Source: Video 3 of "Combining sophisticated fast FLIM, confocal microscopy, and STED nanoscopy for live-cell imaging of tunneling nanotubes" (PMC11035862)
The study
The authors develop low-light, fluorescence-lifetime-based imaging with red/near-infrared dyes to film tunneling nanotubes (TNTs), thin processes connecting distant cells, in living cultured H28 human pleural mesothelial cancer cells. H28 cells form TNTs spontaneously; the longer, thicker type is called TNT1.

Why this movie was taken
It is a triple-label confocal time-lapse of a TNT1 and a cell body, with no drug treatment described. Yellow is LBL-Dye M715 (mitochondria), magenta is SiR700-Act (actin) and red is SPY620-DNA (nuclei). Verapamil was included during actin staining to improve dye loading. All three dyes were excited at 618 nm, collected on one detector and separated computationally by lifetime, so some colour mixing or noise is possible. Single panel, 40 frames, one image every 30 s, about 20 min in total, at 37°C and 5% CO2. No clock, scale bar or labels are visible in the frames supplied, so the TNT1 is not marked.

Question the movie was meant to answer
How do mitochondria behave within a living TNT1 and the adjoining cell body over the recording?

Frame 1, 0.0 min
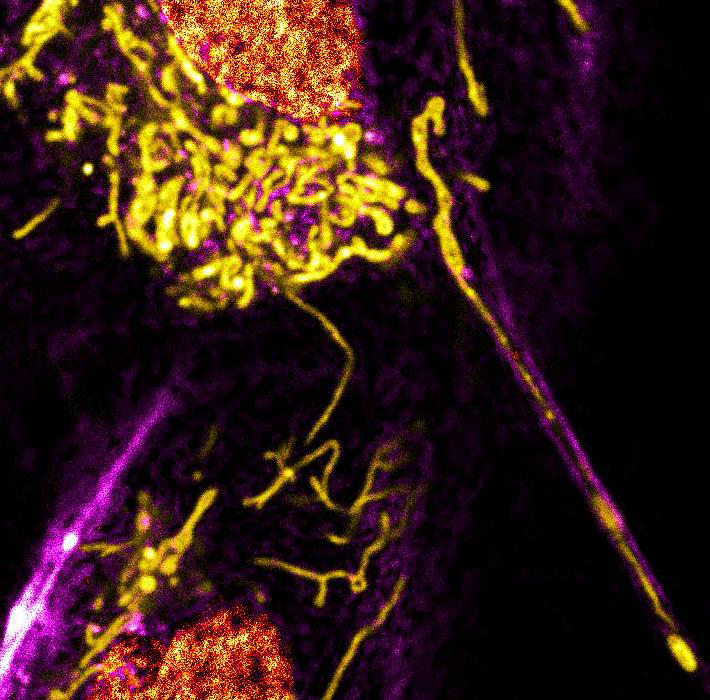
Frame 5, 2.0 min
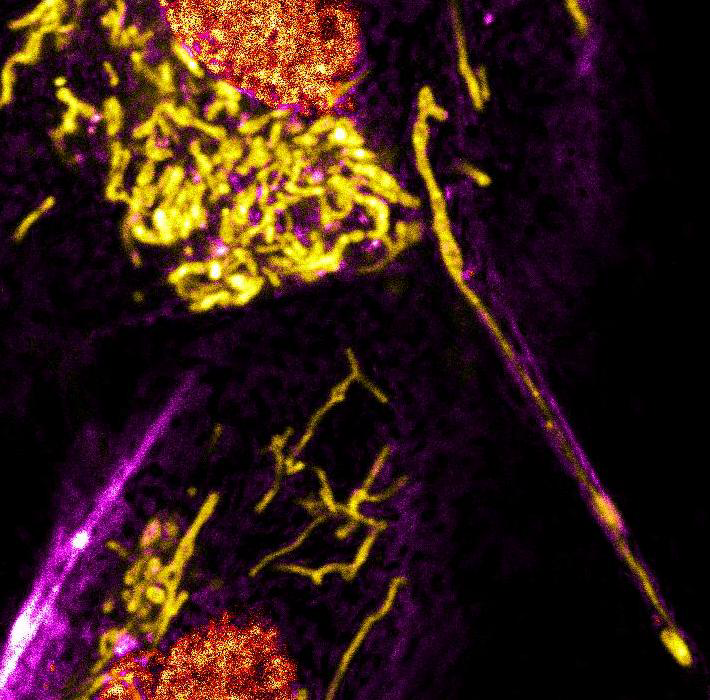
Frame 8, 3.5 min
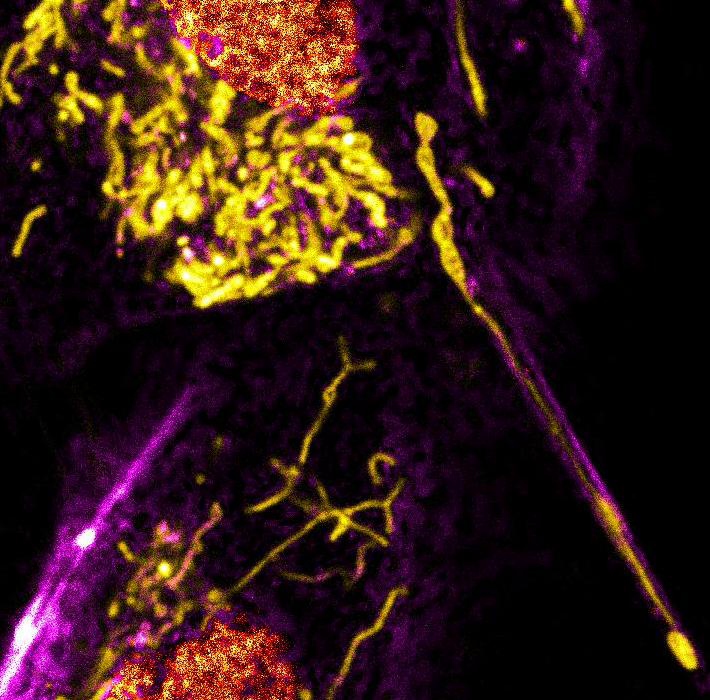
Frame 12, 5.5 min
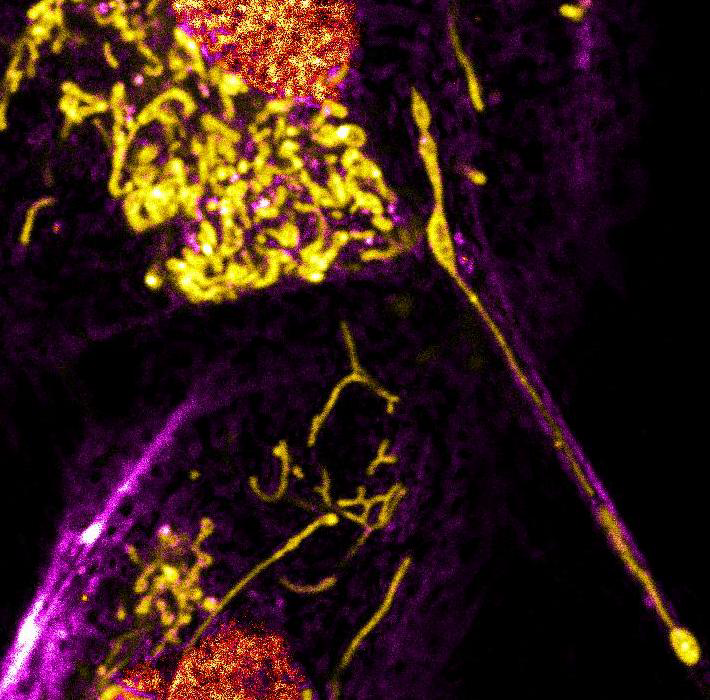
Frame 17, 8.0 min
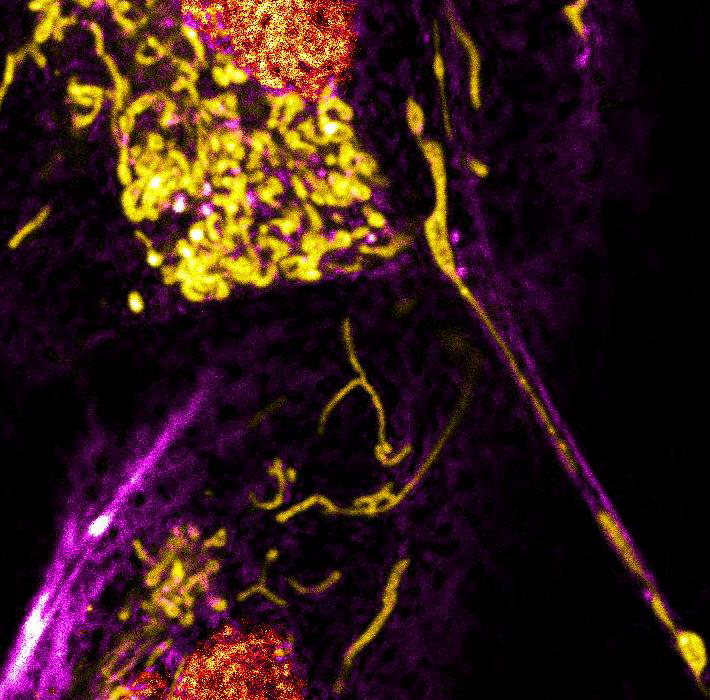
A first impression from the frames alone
The nearly continuous mitochondrial thread becomes a row of segments that creep outward at different rates. Seen: at 0.0 min M715 marks an almost continuous thread with a swelling and a distal bulb. By 19.5 min the tube holds several segments separated by gaps. The rear of the mid-tube swelling nearly stays, a bead nearer the mouth slides outward, and the bulb advances mostly after 13 min. Inference: evenly stretching the tube should carry farther parts farther, so a near bead outrunning a more distal swelling argues against stretching alone. It suggests organelles with unequal drive or tethering. Gaps could be fission, or abutting mitochondria parting.

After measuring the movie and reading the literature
Mitochondria in a cell bridge separate and drift
In one thin bridge between cancer cells, two clear breaks open in a string of mitochondria within 20 minutes and three followed pieces drift outward by different amounts, a pattern that even stretching of the bridge does not explain.

The tests that would settle the cause (a membrane fiducial, matrix photoactivation, Drp1 or microtubule perturbation) cannot be run on this movie. What follows concerns one tube in one movie.

The first reader saw a nearly continuous mitochondrial thread in a TNT1, a thick intercellular bridge, become a row of pieces creeping outward at different rates. I straightened the tube and followed the mitochondrial dye along it.

The breaks are real only in the distal half. Two of two junctions followed there open, at about 7-7.5 min and 13.5-14 min, and fall to background between bright neighbours. The first narrows again by the end. The proximal half was already a string of dim pieces at frame 1, and the occupied share of the tube hardly changes (0.60 to 0.53). So "thread becomes row" overstates it. Cell-body signal and sharpness do fall, but the tube's total signal does not.

The uneven movement is real in all three features measured: a bead advances 62 pixels, the rear of a swelling farther out 24, and the rear of the bulb 46, mostly after 13 min. Even stretching would carry farther parts farther. Uneven deformation of the tube remains possible, since I found no usable fiducial. My first draft also claimed that one mitochondrion overtook the bead. A closer measurement narrowed this: its front was already ahead, and only its rear end passed, as the organelle shortened or partly left focus. Motors and tethers are inference, and fission versus parting of touching ends stays undecided.

Unequal movement or separation appears in two of three other movies: different speeds and a backtrack in Video 6, a bundle dividing in Video 2; none was obvious in short Video 1.

The source paper already reports a mitochondrion dividing and moving both ways in this movie, and a wide range of speeds. Its arrows mark another mitochondrion at the tube mouth. Force-driven mitochondrial fission in cell bodies is also in print. What is left is a modest further case.

A compact spot in the actin-dye channel moves backward beside the thread and stops where the first gap opens. Actin and lysosomes mark division sites in cell bodies, and ten searches of openly licensed papers found no such report in a nanotube. But only one of two distal gaps has it, it is the strongest spot in only 6 of 15 checked frames, and similar spots are common enough that chance is easy. I give it 7%.

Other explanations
1. Uniform stretch alone: disfavoured by the 3 displacements (~5%). Non-uniform deformation of the tube: NOT excluded, since SiR700 actin was too diffuse to serve as fiducial; ~15% as main cause, ~40% as contributor to the late bulb advance.
2. Focus or bleaching: cell-body M715 in this movie fell from 90 to 60 and sharpness from 128 to 85, which counts against image stability; Fig S4A, 10-min series, shows only a few per cent loss. But tube M715 is about equal at start and end (32.6, 33.1) and both distal gaps sit at background between bright neighbours. <5% for the two distal gaps; likely for some proximal dim stretches.
3. Stage drift: a few px in total, too small.
4. Unmixing error: SiR700 1.644 ns and M715 1.26 ns are close. Gap 2 is dark in both colours; <10% for gap 1.
5. Abutting mitochondria parting without fission: ~50%, unresolved.

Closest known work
Nearest: PMC11035862 (source, opened): same movie, fission, bidirectional movement and a range of speeds in TNT1. Left as new: only the timing of two further distal separations and slow, non-monotonic creep, in one tube.
PMC10998583 (opened, keyword passages): tensile force pulls tubules and drives tail-autotomy fission; cultured cell bodies, not TNTs.
PMC12607586 (review, opened, keyword passages): says Drp1 fission often precedes TNT entry; here separation is seen inside the tube.
PMC11245118 (opened, keyword passages): ER-associated actin marks mitochondrial fission sites.
PMC8429648 (opened, keyword passages): lysosomes mark 43/73 division events in HeLa.
PMC10598779 (opened, keyword passages): mitochondria in glioblastoma TNTs; no match for fission, velocity or speed.
PMC5056443, PMC4755738 (search abstracts only): actin and Drp1-dependent fission.

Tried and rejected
Whole-organelle overtaking (my first draft): narrowed after a check to the rear end of one organelle passing the bead. A punctum in every gap: rejected, 1 of 2 distal gaps. A punctum standing out from the background: came out weak (rank 1 in 6 of 15 frames). Patch phase correlation for drift: unreliable, dominated by organelle motion; consecutive whole-frame shifts used instead. SiR700 actin as membrane fiducial: too diffuse. First punctum finder jumped to tube-edge actin; the later tracker has weak frames (5, 8, 18). A bright spot in the bulb was not interpreted because the bulb is saturated.

